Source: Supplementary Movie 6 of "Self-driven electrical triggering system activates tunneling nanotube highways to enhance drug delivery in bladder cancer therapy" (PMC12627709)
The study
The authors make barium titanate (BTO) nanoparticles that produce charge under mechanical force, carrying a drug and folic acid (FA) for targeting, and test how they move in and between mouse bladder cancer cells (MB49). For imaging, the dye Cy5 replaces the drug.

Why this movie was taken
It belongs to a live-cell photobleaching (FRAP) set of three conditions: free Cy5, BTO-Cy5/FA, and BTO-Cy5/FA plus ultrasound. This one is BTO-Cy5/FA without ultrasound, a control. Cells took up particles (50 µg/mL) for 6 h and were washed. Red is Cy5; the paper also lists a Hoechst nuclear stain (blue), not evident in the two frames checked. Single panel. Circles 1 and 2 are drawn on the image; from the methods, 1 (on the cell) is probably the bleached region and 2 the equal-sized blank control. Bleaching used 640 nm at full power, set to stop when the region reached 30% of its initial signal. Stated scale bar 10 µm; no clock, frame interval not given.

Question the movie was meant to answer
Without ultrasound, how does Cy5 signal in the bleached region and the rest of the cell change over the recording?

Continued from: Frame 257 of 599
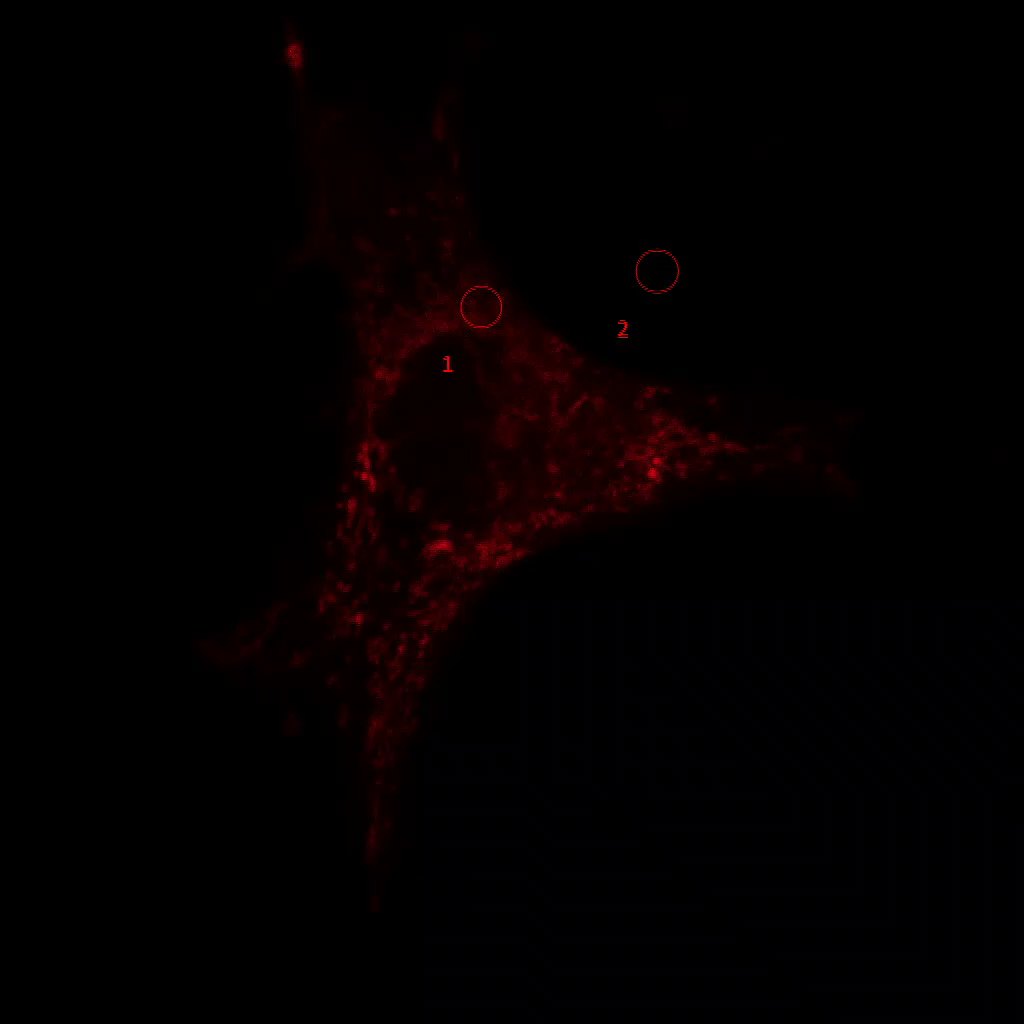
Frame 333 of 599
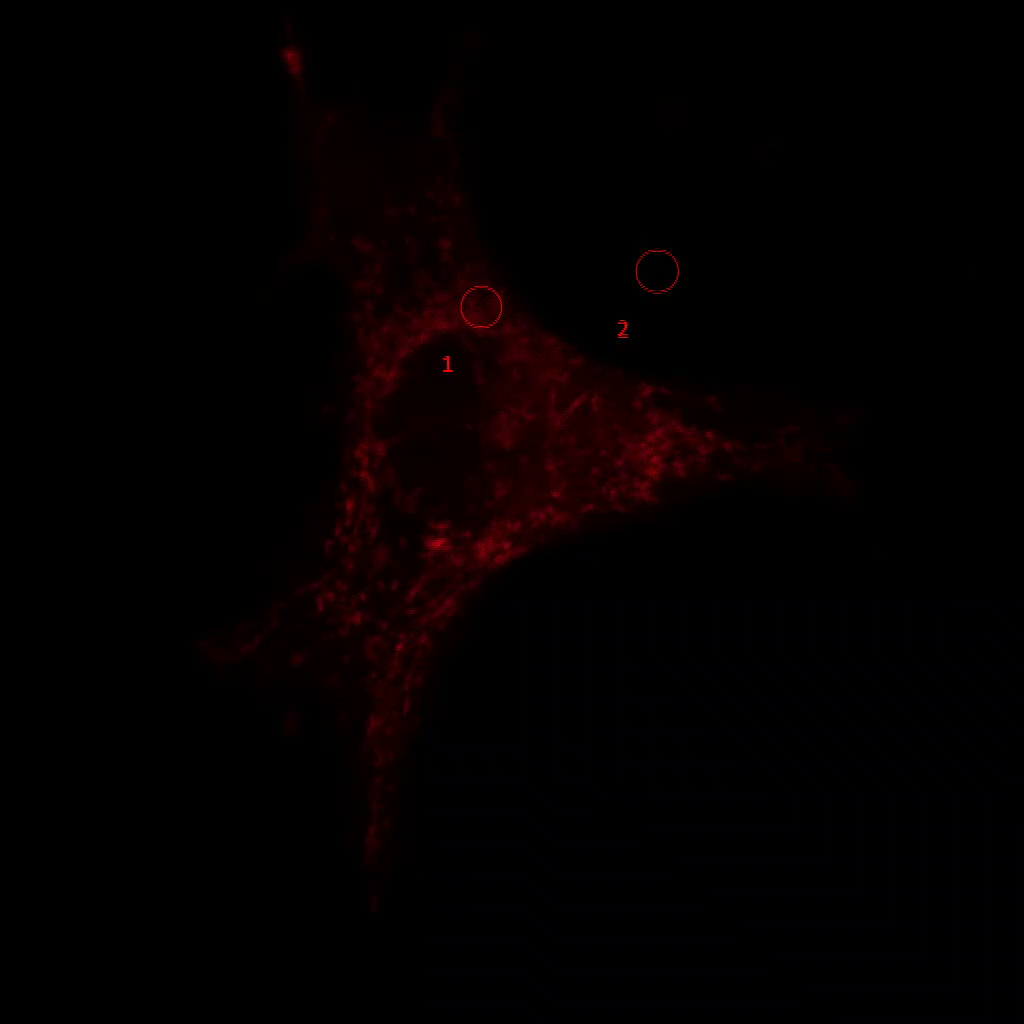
The cell now adds diffuse Cy5 to the bleached patch faster than to the rest of its cytoplasm. Region 1 rises from about 53% to 64% of its original signal, a gain of about a fifth, while distant cytoplasm gains only a few per cent. No bright carrier enters, so this is net refilling by haze. The nearby perinuclear arc also strengthens, and the cell shifts slightly beneath the circle, but following that shift leaves most of the gain.

At the same time, grains across the cell lose sharpness. At the base of the process beyond the nucleus, the brightest grains persist through the first half, then give way to a broader field of small, similar grains; the cluster on the nuclear flank away from region 1 also loses its bright spots. Haze between grains rises together with this loss, including over the presumed nucleus. Dye leaving organelles would do both, but so would the cell drifting in focus, and nothing here separates them.

The soft patch on the nuclear flank facing the broad cytoplasm is now distinct. The long and slanting threads remain traceable, and the distant clump creeps further toward the cell body.

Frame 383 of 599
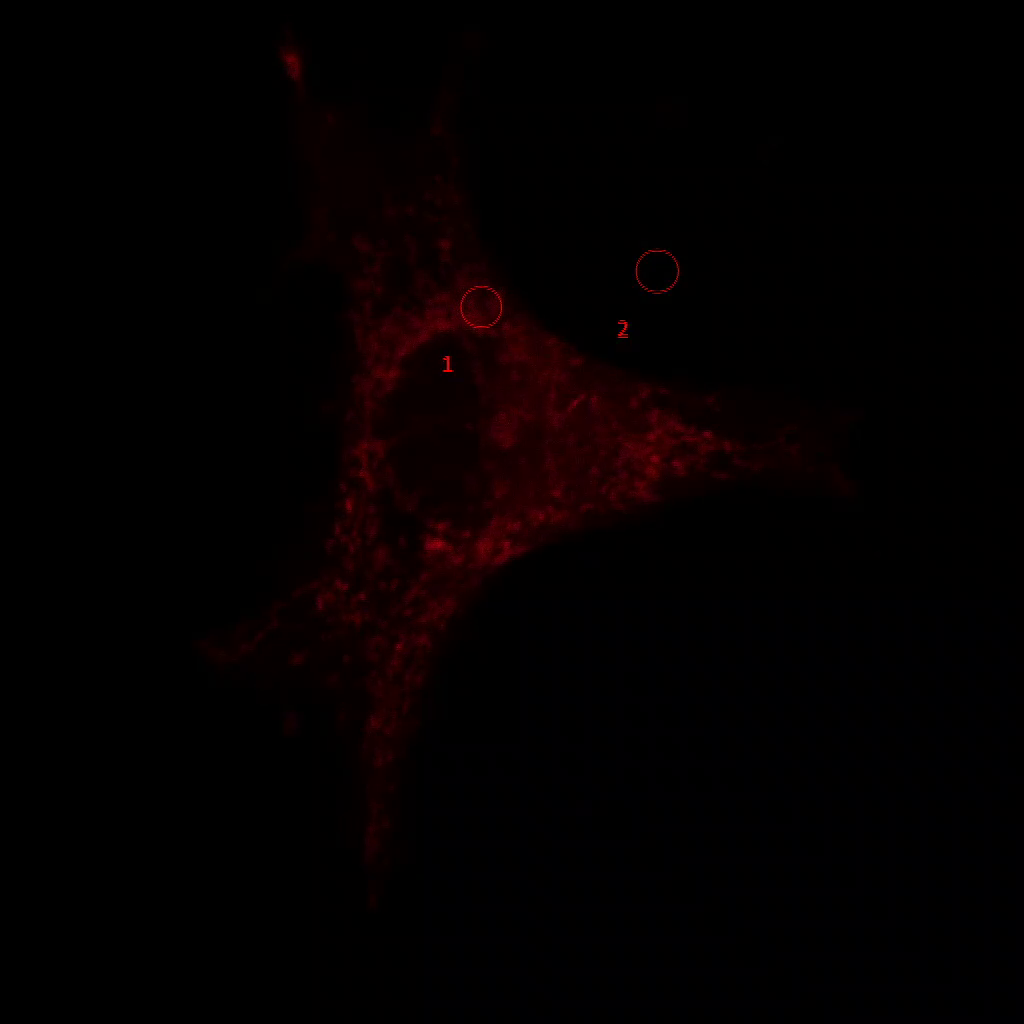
The cell further refills the bleached patch with diffuse Cy5 while the contrast between loaded organelles and the surrounding cytoplasm falls. Region 1 reaches about 68% of its original signal while the distant cytoplasm stays almost level, but no distinct bright grain arrives. Its haze now blends with the adjoining perinuclear cytoplasm, which is also strengthening.

At the process base beyond the nucleus, the dense grains lose about a tenth of their brightness, and the parallel threads leading into the process opposite region 1 blur into less distinct grains. Haze between grains in the broad cytoplasm rises by about as much. That fits Cy5 leaving organelles for the cytosol, but organelles leaving the focal plane could blur grains and add haze in the same way. Imaging bleaching alone would not raise the haze.

The compact body at the nuclear edge persists but becomes slightly smaller, while the slanting thread shortens without moving away. The distant clump shifts only slightly further toward the cell body. Without ultrasound, the visible carriers still move only locally, and what reaches the patch is diffuse.

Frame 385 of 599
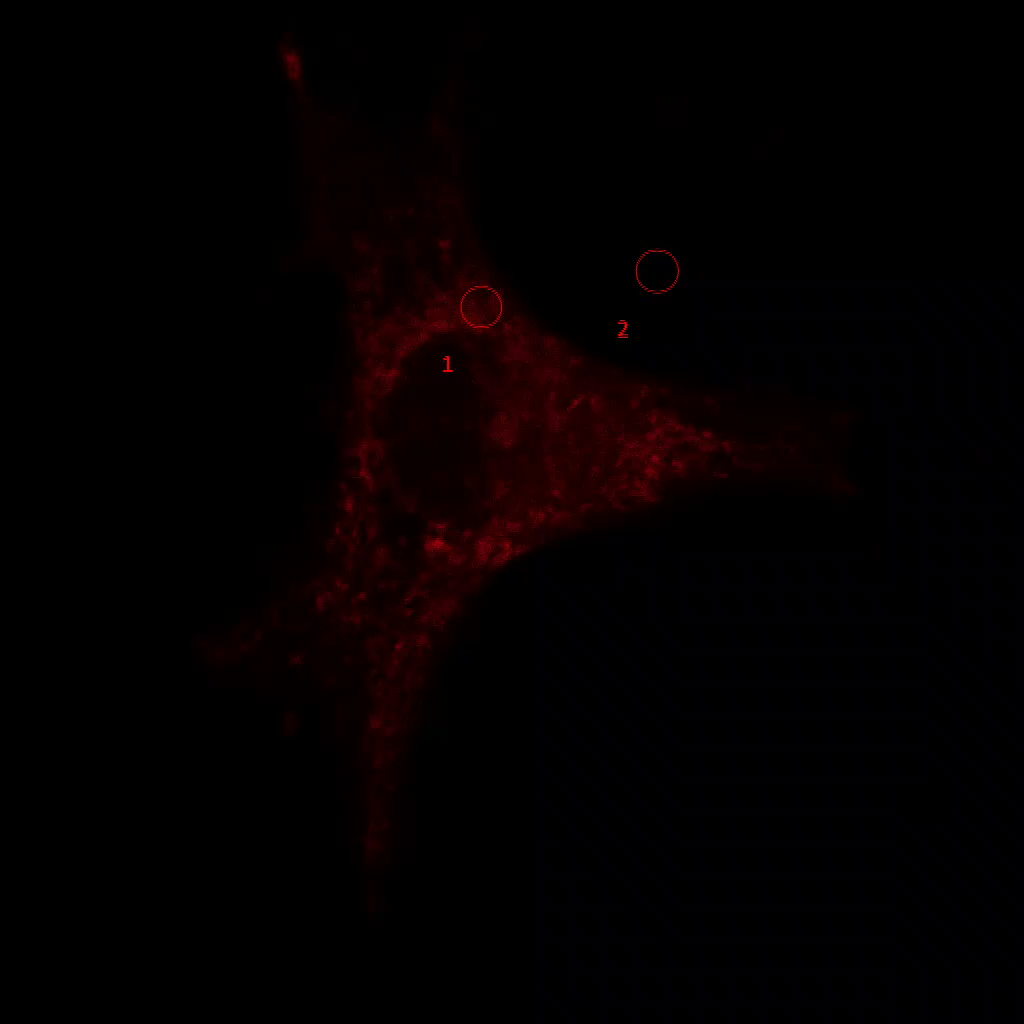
The cell did not visibly redistribute its Cy5 over these two frame steps. Region 1 keeps the partial, diffuse signal it has regained and gains no bright grain, while the compact body at the nuclear edge, the short slanting thread, the process-base grains and the distant clump all stay in place. These brighter stores are therefore still confined to organelles that make no large, fast jumps, although so short a span says nothing about slow exchange.

Faint grains in the side processes and weak strands along the presumed nucleus soften together in the last step, and diffuse signal steps up slightly. This is the third such step, again 128 frames after the previous one, which strongly favours a video-encoding refresh over dye release or organelle breakup. Because encoding may also carry faint detail forward between refreshes, I would trust the persistence of the brighter organelles more than the apparent stillness or fading of the dim threads noted earlier.

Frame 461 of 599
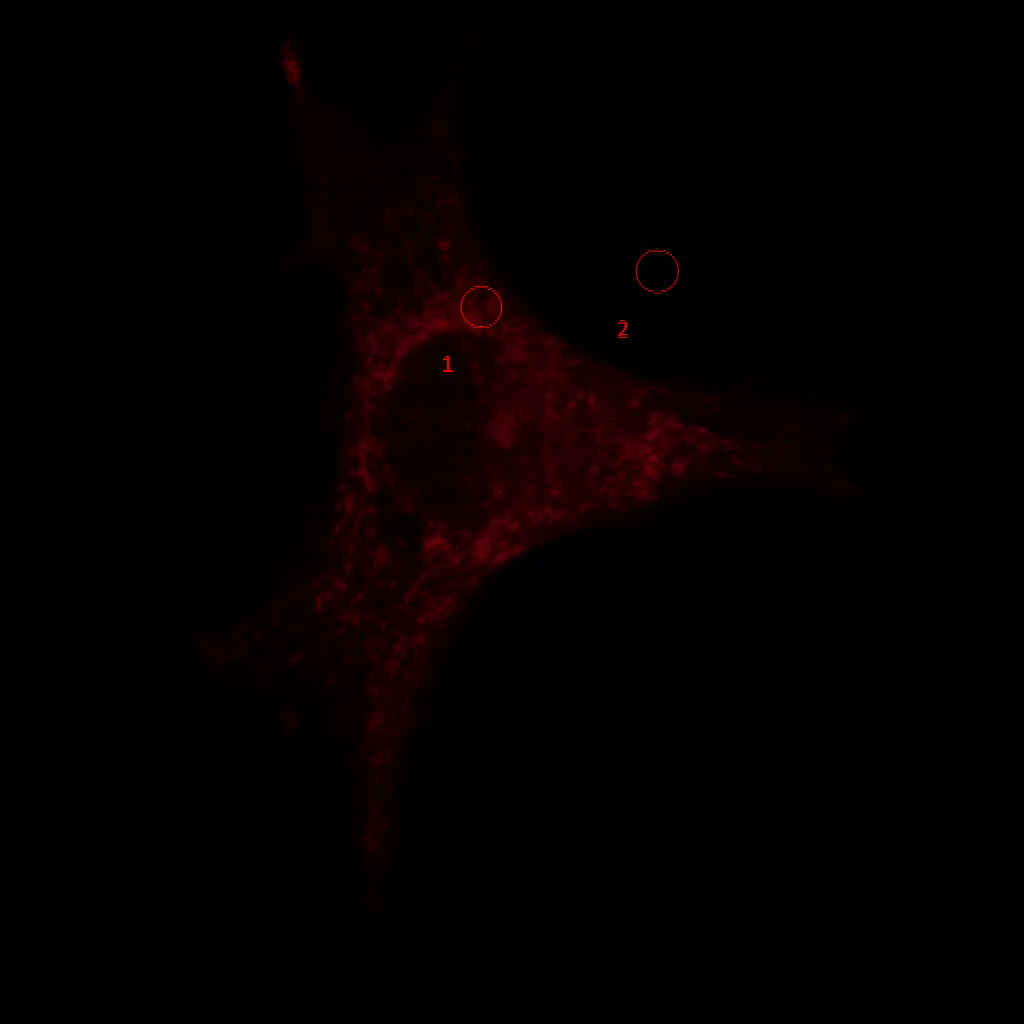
The cell brings the bleached patch close to a plateau with diffuse Cy5 while its concentrated stores lose contrast. Region 1 rises from about 70% to 76% of its original signal, and distant cytoplasm falls slightly over the same interval, so this is a real relative gain. No distinct loaded structure enters. The adjoining perinuclear arc strengthens too, and the patch now looks continuous with it.

At the nuclear edge opposite region 1, the compact bright body dims steadily by about a quarter at its brightest points, and the ring-like cluster beside it becomes smoother. Part of that smoothing follows the encoding refresh just before this interval, so I would not read the ring's filled centre as one organelle changing shape. Dye leaving these stores, their dispersal or drift out of focus could each contribute, and the general softening of grains at the process base fits all three.

The slanting thread nearly fades from view, while the patch on the nuclear flank facing the broad cytoplasm strengthens slightly and stays put, so not all stores share the loss. The distant clump moves very little. Without ultrasound, visible carrier movement remains local.

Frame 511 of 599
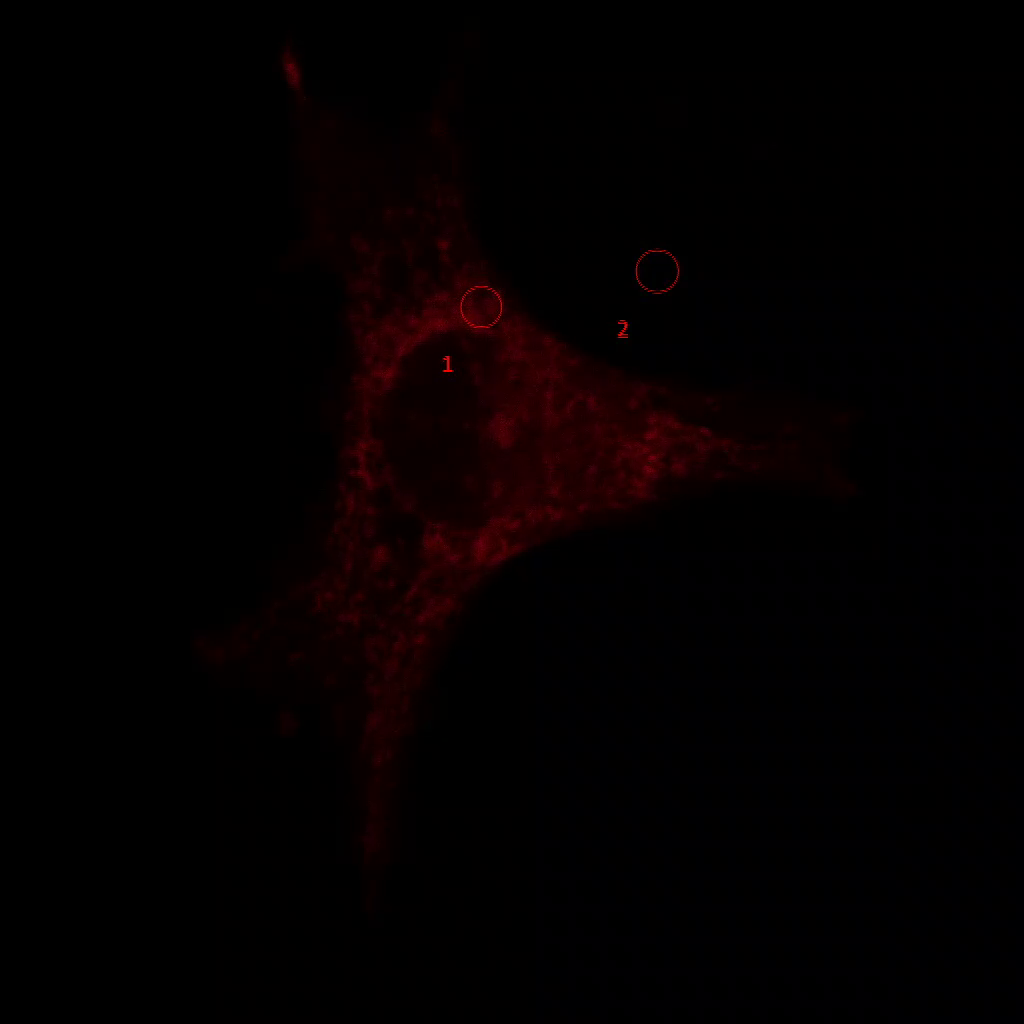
The cell stops adding Cy5 to the bleached patch over this interval. Region 1 stays at about 75% of its original signal, while distant cytoplasm begins to dim by a few per cent. Recovery has therefore reached or come near a plateau, still without a distinct loaded structure entering. Slow imaging bleaching would fit the dimming, and would hide a small further exchange.

At the nuclear edge opposite region 1, the smaller of two adjoining clusters fades further into a diffuse patch, while its neighbour keeps more of its compact form. The smaller cluster may have dispersed, moved out of focus or lost dye. At the process base, grains lose a little brightness without leaving their neighbourhood. The patch on the nuclear flank holds its signal against this general decline, so the stores do not all fade together.

The long thread in the broad cytoplasm remains traceable, and the distant clump narrows and creeps only slightly further toward the cell body, by motor transport or process retraction. Without ultrasound, the visible organelles still move only within small neighbourhoods.

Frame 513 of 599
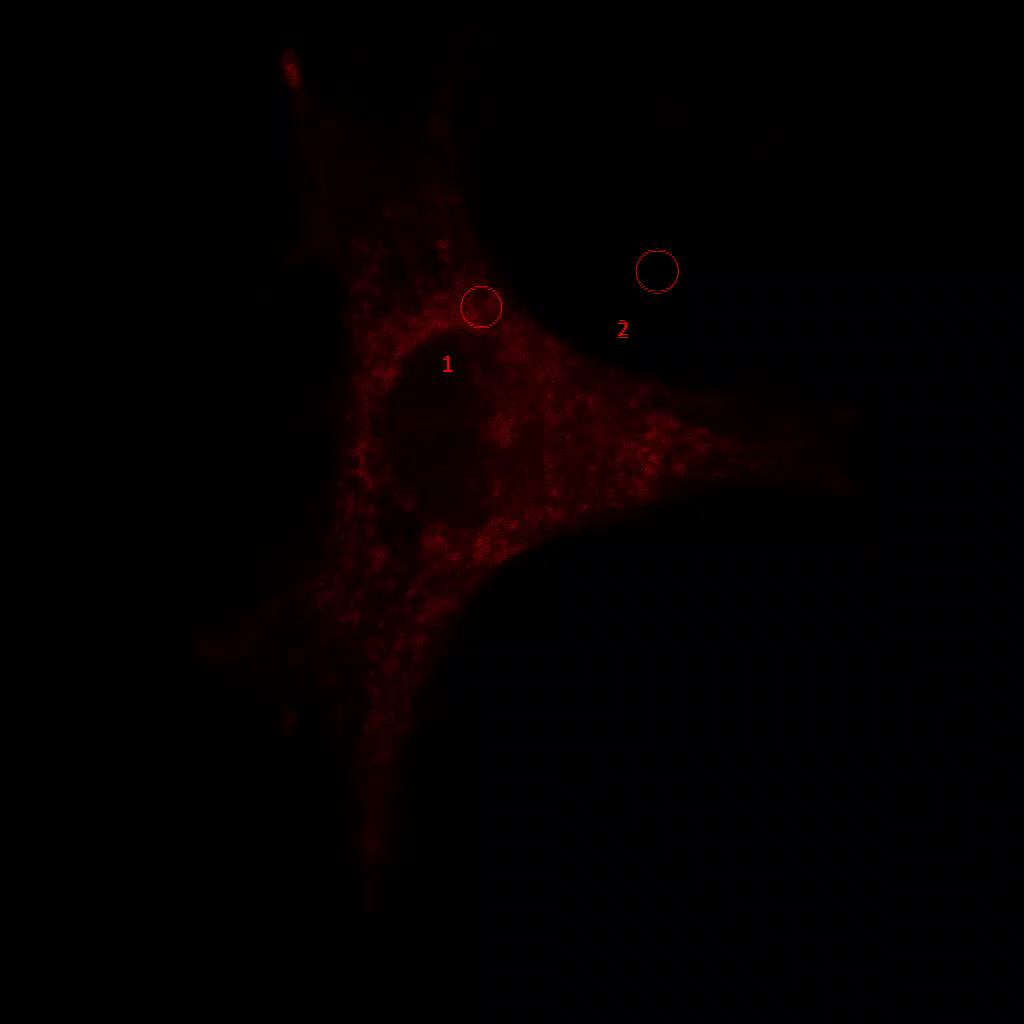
The cell did not visibly redistribute its Cy5 over these two frame steps. The bright patch on the nuclear flank, the process-base stores and the distant clump stay in place, and region 1 keeps its diffuse signal with no distinct loaded structure entering it. The concentrated Cy5 therefore still sits in organelles that make no large, fast jumps, although so short a span cannot exclude slow exchange.

Fine grains and threads change texture across the whole cell in one step, again 128 frames after the last such change, which fits a video-encoding refresh. A slightly stronger haze in region 1 should not be read as a new burst of recovery for the same reason.

At the nuclear edge opposite region 1, the smaller cluster looks grainier but not brighter, so the refresh does not show it regaining Cy5. The thread in the broad cytoplasm now looks more like separate grains, which leaves its identity as one elongated organelle uncertain.

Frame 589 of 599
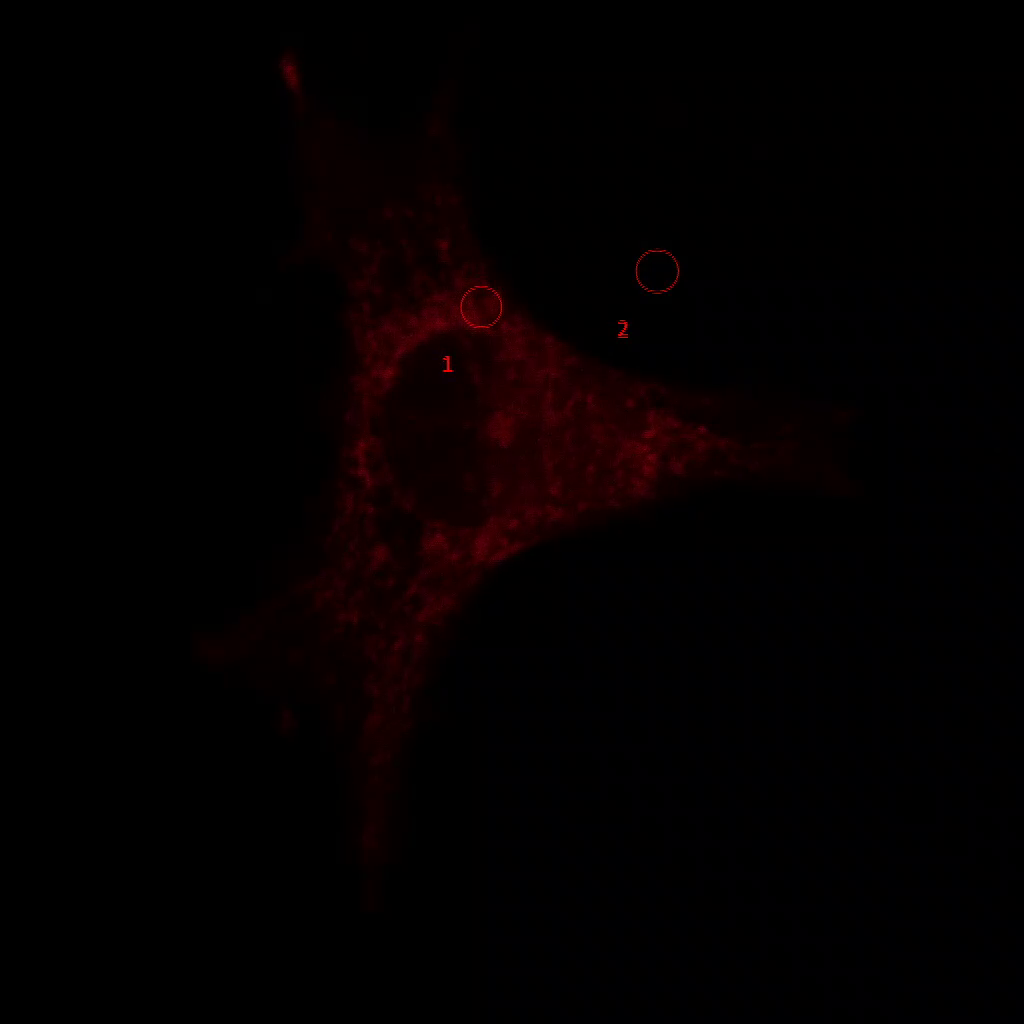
The cell holds the bleached patch near its plateau as the recording nears its end. Region 1 stays close to 78% of its original signal, a diffuse haze that blends into the perinuclear arc, while distant cytoplasm dims by about 4%. Relative to the rest of the cell, the patch is therefore still gaining slightly, through slow exchange or because it bleaches less during imaging. No distinct Cy5-loaded structure enters it.

At the nuclear edge opposite region 1, the two adjoining clusters lose a little more of their compact form and become a looser band of grains along the cell margin. The patch on the nuclear flank keeps its brightness and place, so uniform imaging bleaching alone cannot easily explain this. Local dispersal or a focus shift is more likely, and dye release remains unproven. The process-base grains fade slightly without leaving their neighbourhood, and the distant clump shifts only slightly toward the cell body.

Without ultrasound, then, organelles keep moving locally, and the Cy5 that has returned to the patch is diffuse, not carried in visible structures.

